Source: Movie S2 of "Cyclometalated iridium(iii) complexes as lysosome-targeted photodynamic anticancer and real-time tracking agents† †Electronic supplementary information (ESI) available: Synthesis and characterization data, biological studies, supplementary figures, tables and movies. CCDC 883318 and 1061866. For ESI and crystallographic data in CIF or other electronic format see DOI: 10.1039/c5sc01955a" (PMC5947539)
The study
The authors made four iridium complexes with pH-sensitive emission, intended as photosensitizers for photodynamic therapy (PDT, in which light makes the compound produce singlet oxygen), and tested their behaviour in cultured human cells.

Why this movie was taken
It is the no-PDT condition, paired with another movie of cells given PDT (120 s, 4.8 J cm-2). Living A549 human lung carcinoma cells were loaded with complex 2 (10 µM, 12 h) and imaged by confocal microscopy. Yellow is the phosphorescence of complex 2 (excitation 405 nm, emission 580 ± 30 nm), which the authors use as a lysosome label; it emits more strongly in acidic surroundings. There is one panel and no other marker. Pictures were taken every 5 min; many movie frames are repeats. No clock or scale bar is visible, and the total duration of this file is not certain.

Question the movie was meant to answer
In loaded cells not given PDT, what happens over time to the brightness and distribution of the complex 2 signal?

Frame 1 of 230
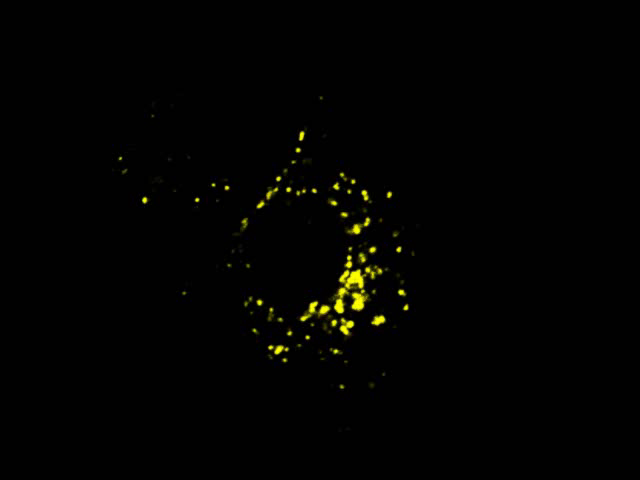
The A549 cell is holding complex 2 inside intact, acidic compartments, as expected of a healthy cell after 12 h of loading. Its lysosomes are kept near pH 4.5-5 by the proton-pumping V-ATPase, and a basic, membrane-permeant compound can become protonated and trapped there. Complex 2 also emits more strongly in acid, so its signal reports both how much has accumulated and how acidic the compartment is. In this frame it is confined to discrete puncta, with almost none in the cytosol between them, so there is no sign of leakage.

The puncta surround a large dark oval, almost certainly the nucleus, which excludes the complex. They crowd on one flank of it, probably around the microtubule-organizing centre, where dynein gathers lysosomes; others lie scattered toward the periphery or in a row along what may be a cell extension. The sparse puncta off to the other side may belong to a neighbouring cell. Fainter spots could be less loaded, less acidic or out of focus, and the dense cluster looks saturated, which could hide modest changes in brightness.

The experiment asks whether lysosomes keep this signal without PDT. Because 405 nm imaging also excites the photosensitizer, each exposure may itself deliver a small light dose.

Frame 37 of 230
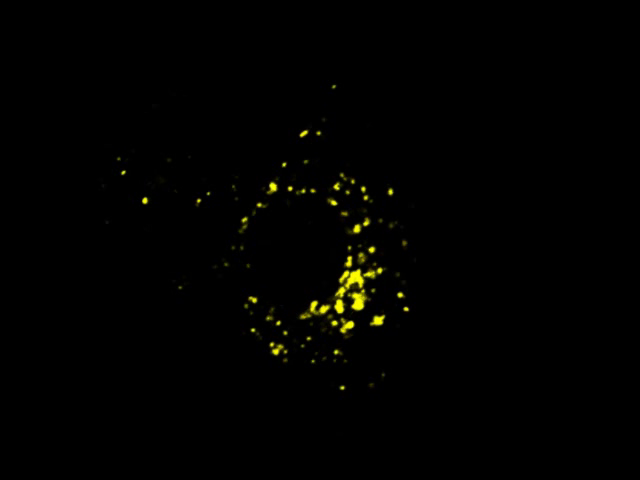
The cell keeps complex 2 inside its lysosomes while it goes on moving them, as a living cell with working motors would. The pictures change only about twice here, so this is probably some 10 minutes of real time. The lysosomes strung along the presumed extension rearrange most: the row breaks up, its elongated punctum swings round, and near the nuclear edge several puncta gather into one compact bright spot. That could be clustering, fusion or simple overlap, which this resolution cannot separate.

The dense juxtanuclear cluster hardly moves, so drift of the whole field cannot explain the peripheral shifts. Known lysosome behaviour fits this: peripheral ones run on microtubules by kinesin and dynein, while many perinuclear ones stay confined. Five-minute gaps are too long to follow individual runs.

Cytosol and nucleus stay dark, so there is no visible leakage. A few puncta dim while neighbours do not, which focus could explain; overall, lysosomal acidity and retention appear maintained.

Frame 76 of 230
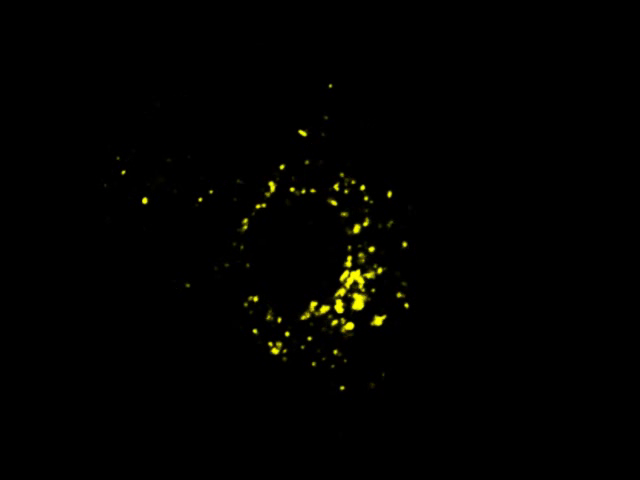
The cell still retains complex 2 in its lysosomes and keeps rearranging them, with no sign that compartments are failing. This interval holds only one new step, probably five minutes. In between, the arrangement seen before frame 37 comes back in every lysosome at once, which separately driven organelles would not do, so an earlier picture has been shown again. Compared with frame 37, the compact spot near the nuclear edge now stretches and resolves into adjoining lobes. This weakens full fusion as the explanation and favours clustered lysosomes, although brief contacts that exchange content remain possible.

In the presumed extension, the elongated lysosome swings from one tilt to the opposite while barely changing place, as if tethered or pulled by opposing motors. Beside it, where its small companion lay, only a much fainter punctum remains; the companion may have left the focal plane, or moved away and been replaced.

Outside the juxtanuclear cluster about as many lysosomes brighten as dim. Such opposite changes suggest movement through focus or local differences in acidity or load, not a cell-wide pH shift. The cluster persists, and the cytosol and nucleus remain dark.

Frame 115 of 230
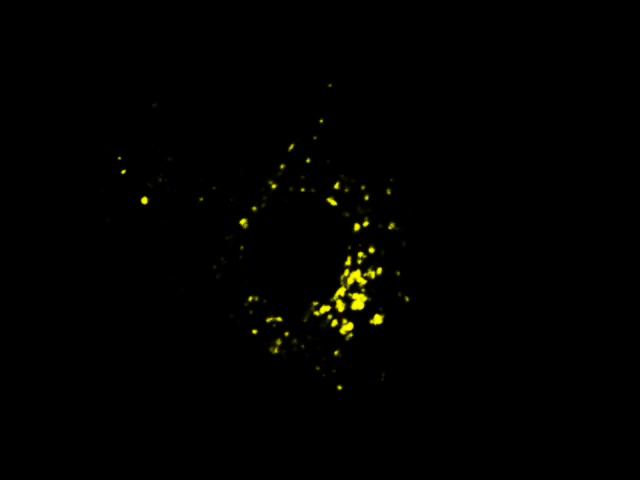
The cell still holds complex 2 in discrete lysosomes, but the smaller, outlying ones now give less signal on balance. Over two new pictures, probably some ten minutes, signal outside the juxtanuclear cluster falls by about a fifth while the cluster's hardly changes. Several puncta above the nucleus and at the outer flank dim or disappear, and the small group below the nucleus loses about half its signal. A few brighten, including one in the extension. In the presumed neighbour the large punctum also grows broader in place, by nearly half in area, so it gains signal while others lose it. Slight focal drift, bleaching or partial loss of acidity or load could each explain the dimming. The mixed response favours focus, although saturation could hide a decline in the cluster. The cytosol stays dark. In the paired movie of PDT-treated cells a cytosolic haze is plain, so substantial release would probably show here, unless the two movies were displayed differently.

Transport continues: the elongated lysosome swings again and moves toward the cell body, which weakens my tethering idea and suggests dynein-driven motion. The formerly compact spot is reduced to small separate puncta, while a pair at the nuclear edge draws together into one larger body.

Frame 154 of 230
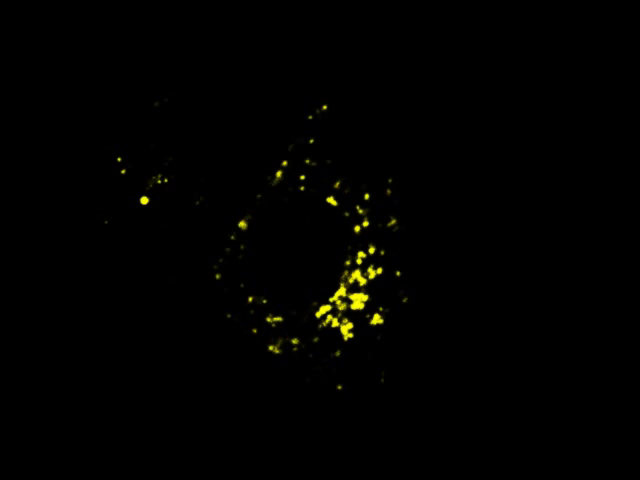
The cell still holds complex 2 in its lysosomes and keeps redistributing them, and over probably two more five-minute steps the outlying dimming does not become a general decline. The small group below the nucleus partly recovers, and faint puncta at the nucleus's outer side brighten. Reversible changes like these favour movement through focus over progressive loss of acidity or load, though recovery of individual lysosomes is possible. In the presumed neighbour, a small group emerges beside the large punctum, which keeps enlarging in place, by about two fifths in area. Swelling, added load or a slow drift of focus into that cell could each explain this one-way change.

Inside the juxtanuclear cluster, one large member dims and becomes mottled, and the nucleus-facing edge thins, while adjoining lysosomes stay bright. The mottled member may be a clump dispersing or leaving focus. Local membrane damage is less likely but not excluded, since no haze appears around it and a small release could be too dim to see.

In the extension, the elongated lysosome fades almost in place, so sustained dynein-driven travel toward the cell body, which I suggested earlier, is not supported. Puncta near the tip rearrange, but gaps this long prevent reliable tracking.

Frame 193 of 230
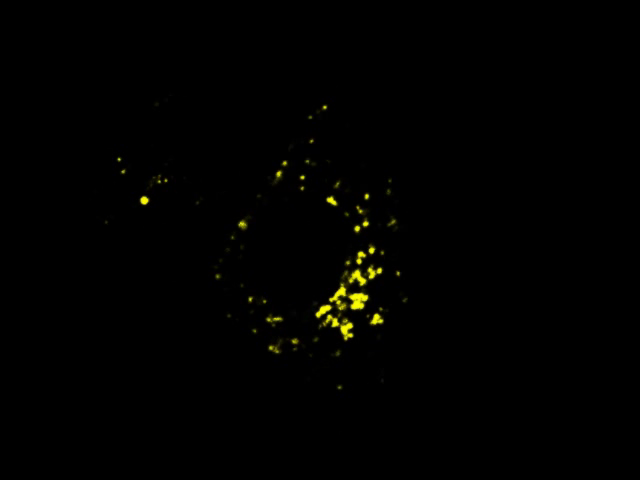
The cell still holds complex 2 in discrete lysosomes, and this interval contains one genuine new arrangement, probably five minutes on. In it, puncta near the tip of the presumed extension regroup into a short arc with a bright punctum beside it. The large body on the nucleus's side away from the cluster loses about two fifths of its signal and becomes mottled, and the cluster's nucleus-facing fringe thins further. In the presumed neighbour, the small group beside the large punctum strengthens while two outlying lysosomes fade. Clumps dispersing, defocus or local loss of acidity could explain the mottling; the opposite changes argue against a cell-wide pH shift.

At the end of the interval every lysosome, including the irregular members of the cluster, is back in its previous place and shape. Lysosomes driven separately by kinesin and dynein would hardly retrace their paths together, so the earlier picture has been shown again, out of sequence. It is dimmer throughout than when first shown, with no change in shape. That points to display scaling and not to bleaching or lost acidity, so the apparent recovery of the mottled body is not biological.

No cytosolic or nuclear haze appears in either picture, so retention in puncta still holds.

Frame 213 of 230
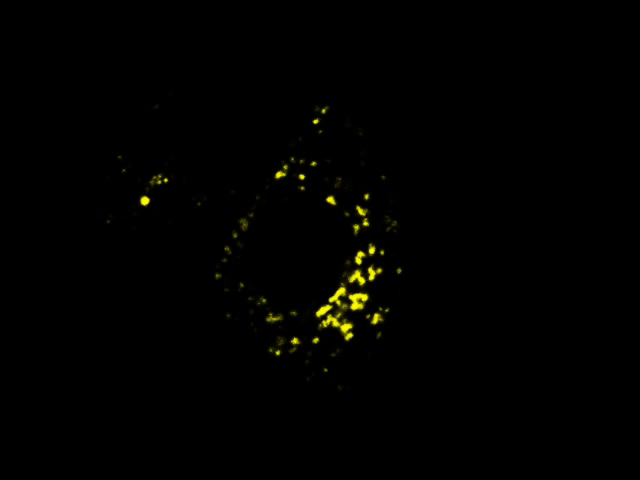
The cell still confines complex 2 to lysosomes, and the arrangement follows on from the new one seen briefly before frame 193, not from the repeated picture. The tight group near the tip of the presumed extension and the mottled body opposite the cluster were both already present there, so the true step is probably about five minutes and is modest. The juxtanuclear cluster keeps its main shape, consistent with mobile peripheral and confined perinuclear lysosomes.

Brightness changes remain mixed. Two puncta beneath the nucleus and a clump at the base of the extension brighten, while the mottled body and a diffuse punctum at the outer flank dim further, and a formerly round lysosome by the nucleus turns irregular. In the presumed neighbour, the large punctum and the small group beside it strengthen again while two outlying lysosomes lose about half their signal. A cell-wide loss of acidity would not readily produce these opposite changes; movement through focus or regrouping is likelier.

The mottled member inside the cluster looks more diffuse, and the fringe facing the nucleus fades further. Local dispersal, defocus or loss of acidity could explain this. The cytosol and nucleus stay dark, so widespread rupture is not evident, though a small, dilute leak could go undetected.

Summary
A549 lysosomes, acidified by the V-ATPase, probably trap complex 2 by protonation. Its signal reports both load and acidity. From frame 1 to frame 213, the cell keeps the complex in discrete puncta around a dark nucleus, with no cytosolic or nuclear haze. The juxtanuclear cluster, probably near the microtubule-organizing centre, persists throughout, with local reshaping. Lysosomes in the presumed extension rearrange repeatedly: their row breaks up by frame 37, the elongated member swings by frames 76 and 115 and then fades in place, and a tighter group lies near the tip in frames 174-192 and 213. This fits motor-driven transport, though motors were not seen and single runs cannot be followed.

Outlying puncta dim on balance by frame 115, then change in both directions. One cluster member is mottled by frame 154, and other bodies in frames 174-192 and 213. The file holds ten distinct pictures, so it probably spans about 45 minutes at 5 min each. Two are shown again out of sequence (frames 57-75 repeat 19-36, and 193-212 repeat 154-173), so returns to earlier arrangements there are not biological.

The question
Without PDT, the complex 2 signal stays largely bright and punctate, and its distribution shifts through lysosome movement and regrouping rather than visible release. Frames 1, 76, 115, 154 and 213 show this. Brightness is not constant: displayed signal falls by about 5% in the juxtanuclear cluster and about a quarter outside it, while some lysosomes strengthen.

The movie answers the question clearly for retention in puncta, less so for brightness. In the paired PDT movie, a cytosolic haze appears by its third picture and the main cell's punctate signal falls by about half; here the cytosol stays near black and the main cell's punctate signal falls by just under a fifth. The contrast supports lysosomal release after PDT, but rests on one field each, possibly displayed differently. Saturation, a single focal plane and bleaching prevent a total measurement, and a small leak might be invisible.

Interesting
A lysosome in the presumed neighbour enlarges at every new picture between frames 1 and 213 while staying in place, to almost three times its starting bright area. It could be swelling from trapped base, fusing or gaining load. A small group beside it also brightens from about frame 135, so slow focal drift into that cell is a serious alternative. Confidence is high for the apparent growth, low for its cause, since saturation lets brightening look like enlargement. Unsaturated z-stacks with LAMP1-GFP, with and without complex 2, would test this.

Two adjoining puncta beside the nucleus form one larger body by about frame 96, which is mottled in frames 174-192 and dimmer at frame 213. One cluster member also becomes mottled and loses about half its signal, and the nucleus-facing fringe loses about two thirds. Clustering, dispersal, defocus, uneven content or membrane damage could explain this; confidence in damage is low. Galectin-3 recruitment and super-resolution imaging would help.

The cluster as a whole retains signal better than outlying lysosomes. Other work has found perinuclear lysosomes more acidic and less mobile than peripheral ones (PMC12864862); bleaching or a small photodynamic effect of 405 nm imaging could also contribute. Confidence is low to moderate because focus and saturation matter. Ratiometric pH imaging at several light doses, with bafilomycin controls, would test it.

